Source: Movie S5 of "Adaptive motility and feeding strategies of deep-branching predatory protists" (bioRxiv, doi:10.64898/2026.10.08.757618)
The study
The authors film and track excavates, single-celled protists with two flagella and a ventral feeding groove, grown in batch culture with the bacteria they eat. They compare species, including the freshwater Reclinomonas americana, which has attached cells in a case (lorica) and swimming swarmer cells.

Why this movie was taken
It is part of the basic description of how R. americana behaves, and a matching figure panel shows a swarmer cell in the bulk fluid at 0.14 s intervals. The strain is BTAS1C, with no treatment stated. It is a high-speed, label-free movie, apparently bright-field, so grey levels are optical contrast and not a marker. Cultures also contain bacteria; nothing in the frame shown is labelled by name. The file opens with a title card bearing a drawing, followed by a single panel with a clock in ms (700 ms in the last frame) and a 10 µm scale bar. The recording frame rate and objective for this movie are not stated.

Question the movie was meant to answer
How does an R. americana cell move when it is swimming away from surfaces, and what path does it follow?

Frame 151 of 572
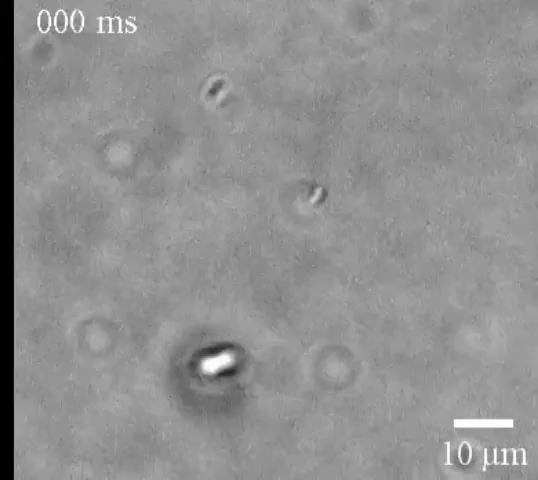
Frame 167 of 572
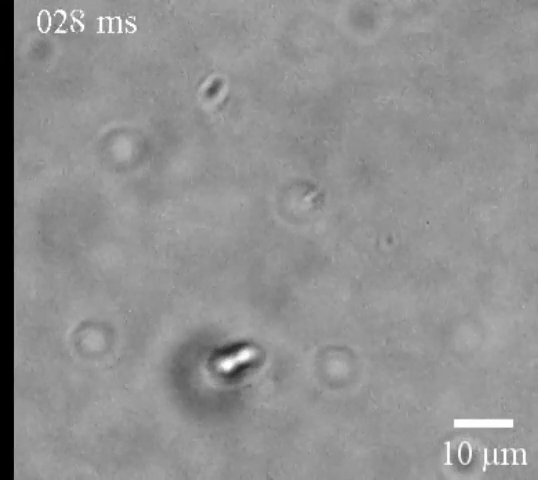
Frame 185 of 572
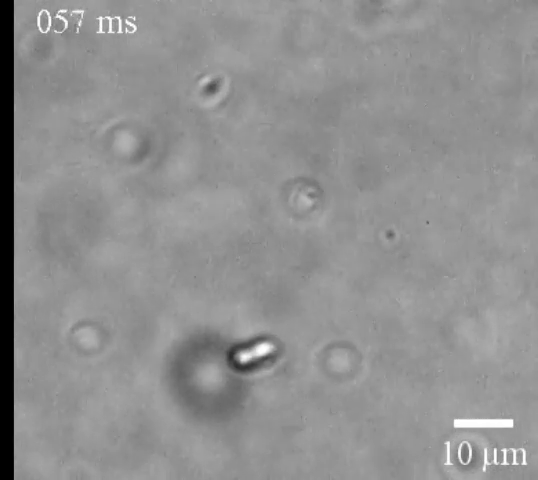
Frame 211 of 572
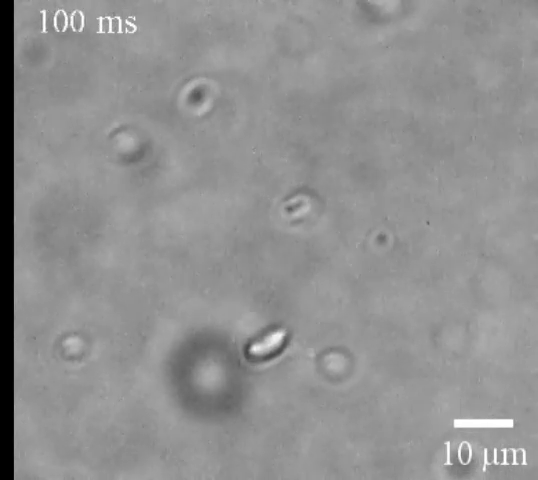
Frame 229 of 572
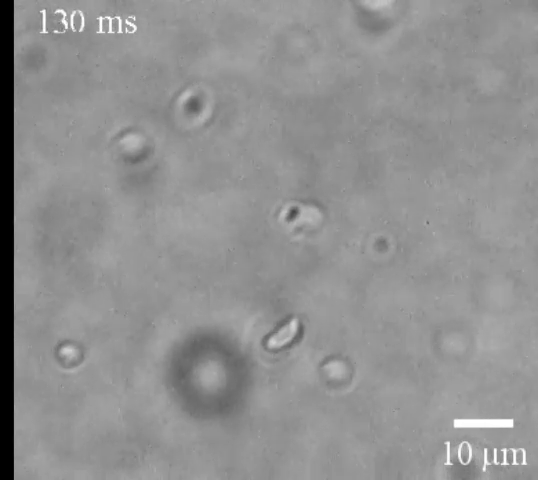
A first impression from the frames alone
Slow alternating turns accompany changes in contrast and notch side, as in one loose helical turn. Seen: the heading turns about 40 degrees one way by 200 ms, back by about 350 ms, then about 60 degrees the first way by 600 ms. The body goes from bright-cored, to faint near 150-180 ms, to dark-lobed by 210-340 ms, faint again near 372-430 ms, then increasingly dark. The notch is on one flank near 120 ms, the other at 310-410 ms, and back on the first after 470 ms. Inference: lateral turning, depth excursion and body roll on one period of roughly 350-400 ms would be a helix slow against the beat (roughly 17-20 rocks per turn). The return to faint contrast near 400 ms matters because a one-way focus drift would not produce it.

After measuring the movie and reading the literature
Swarmer's slow turns may be corkscrew swimming
One swimming Reclinomonas cell swings slowly left, right and left again while its outline and focus change, as under two turns of a corkscrew path could look, but the clip is too short to prove it and a bacterium touches or passes close to the cell just at the middle turn.

How does a free Reclinomonas swarmer move? This clip shows one cell for 0.7 s, so nothing here can be claimed beyond that cell. The tests a helix needs are either impossible here (calibrated depth, measured roll, several cycles) or did not support it: random-walk headings fit a sinusoid as well in 31-38% of simulations, contrast and lateral position are 93-154 degrees apart, not clearly a quarter period, and the bent side agrees with turn direction in 15 of 23 time points, only 10 of 18 outside bacterial contact.

The observation itself holds. The cell travels 59 um at 62-120 um/s. Its course swings from about 26 to 81 degrees by 200 ms, down to 5 by 350 ms, stays low to 475 ms, and reaches 104 at 600 ms; the body axis swings less. Core contrast goes from bright to moderately dark by 275 ms, returns almost to zero at 400-425 ms, then darkens strongly. The notch is on the left, then right, then left, though unreadable at 365-440 ms.

Two confounds matter. Several bacteria also darken or come into focus during the clip, so part of the cell's one-way trend is probably sample or focus drift. Most of them lack the return near 400 ms, but some objects oscillate or reverse, and roll of a flattened body could also change contrast without depth. Second, a bacterium arrives at the cell's front at about 285-305 ms and stays by its right flank until about 430 ms; the sharpest turn is at 320 ms. It may have caused that turn, although the right-side notch precedes it and the other two turns occur without it.

I still favour a loose helix with body roll, at 60%. Course swings stay at 0.38-0.42 s under each trend and with the contact window removed; lateral periods range over 0.36-0.45 s and contrast over 0.39-0.61 s. The strongest support is from other cells: the authors state that paths range from nearly straight to helical, and their tracks include regular undulations of, by eye, 25-45 um. In J. libera, the same lateral fit recovers 0.68 s against the published 1.5 Hz roll.

The general finding is therefore already in the source paper; Fig. 2k even shows this cell's changing appearance. Slow helices over a fast beat are known in Chlamydomonas, and long-axis rotation in excavate-like flagellates. What remains is a provisional period for one cell. Several seconds of calibrated 3D tracking, away from bacteria, would decide.

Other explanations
(1) Bacterium contact or close passage drives the second turn, about 20%. A bright bacterium reaches the front at about 285-305 ms and lies by the right flank until about 430 ms; sharpest turn -790 deg/s at 320 ms. Against: turns at 100-200 and 480-600 ms, and a right notch at 255-275 ms, occur without it. Touch itself is not proven from one plane; one event only. (2) Irregular steering, no fixed period, about 20%, overlapping (1): not excluded. Against: the paper's regularly wavy tracks, other cells. (3) Shared focus or sample drift for the whole contrast record, under 10%: bacteria C and D go bright to dark or fade, A and E darken, H comes into focus, which supports drift for the trend; C, D and E lack the 370-430 ms return. Against this control: B reverses around 400 ms (it crosses object A's ring) and G and F oscillate, so it is imperfect. The fixed ring is unchanged but may not lie in the sample. (4) Roll of a flattened body (4.5 by 2.8 um) changes contrast without depth change: open, and compatible with the helix. (5) Compression artefact: rejected, changes last tens of frames along a smooth path.

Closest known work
Nearest: the source preprint, opened. Same: this cell, and helical paths for this species. Left as new: only a provisional period for one cell. PMC7617974 (opened): Chlamydomonas rolls at 1-2 Hz on helices from nonplanar beating, slow helix over a fast beat; differs in organism, and roll here is inferred. PMC13128348 (opened): groove-bearing excavate-like flagellates rotate on the long axis when free-swimming; other lineages. PMC6212452 (opened): Ophirina flips rapidly about its anteroposterior axis; no slow helix in the passages read. PMC12423646 (opened): flagellar review, no R. americana swimming in the passages read. PMC8531007 (abstract only): 3D helices in Tetrahymena. PMC11145212: not readable.

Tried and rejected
Unmasked tracking gave false heading values at 330-500 ms; bacterium masked in a check. A single-period fit as proof of periodicity: random walks fit as well. Quarter-period test on contrast: inconclusive. Contrast as depth gauge: period depends on detrending, trend partly shared, and it missed the known J. libera roll. Groove-inward turning: r = 0.49 overall, 0.18 outside contact; coarser repeat r = 0.36, shift p = 0.14, and the sign test near chance outside contact.

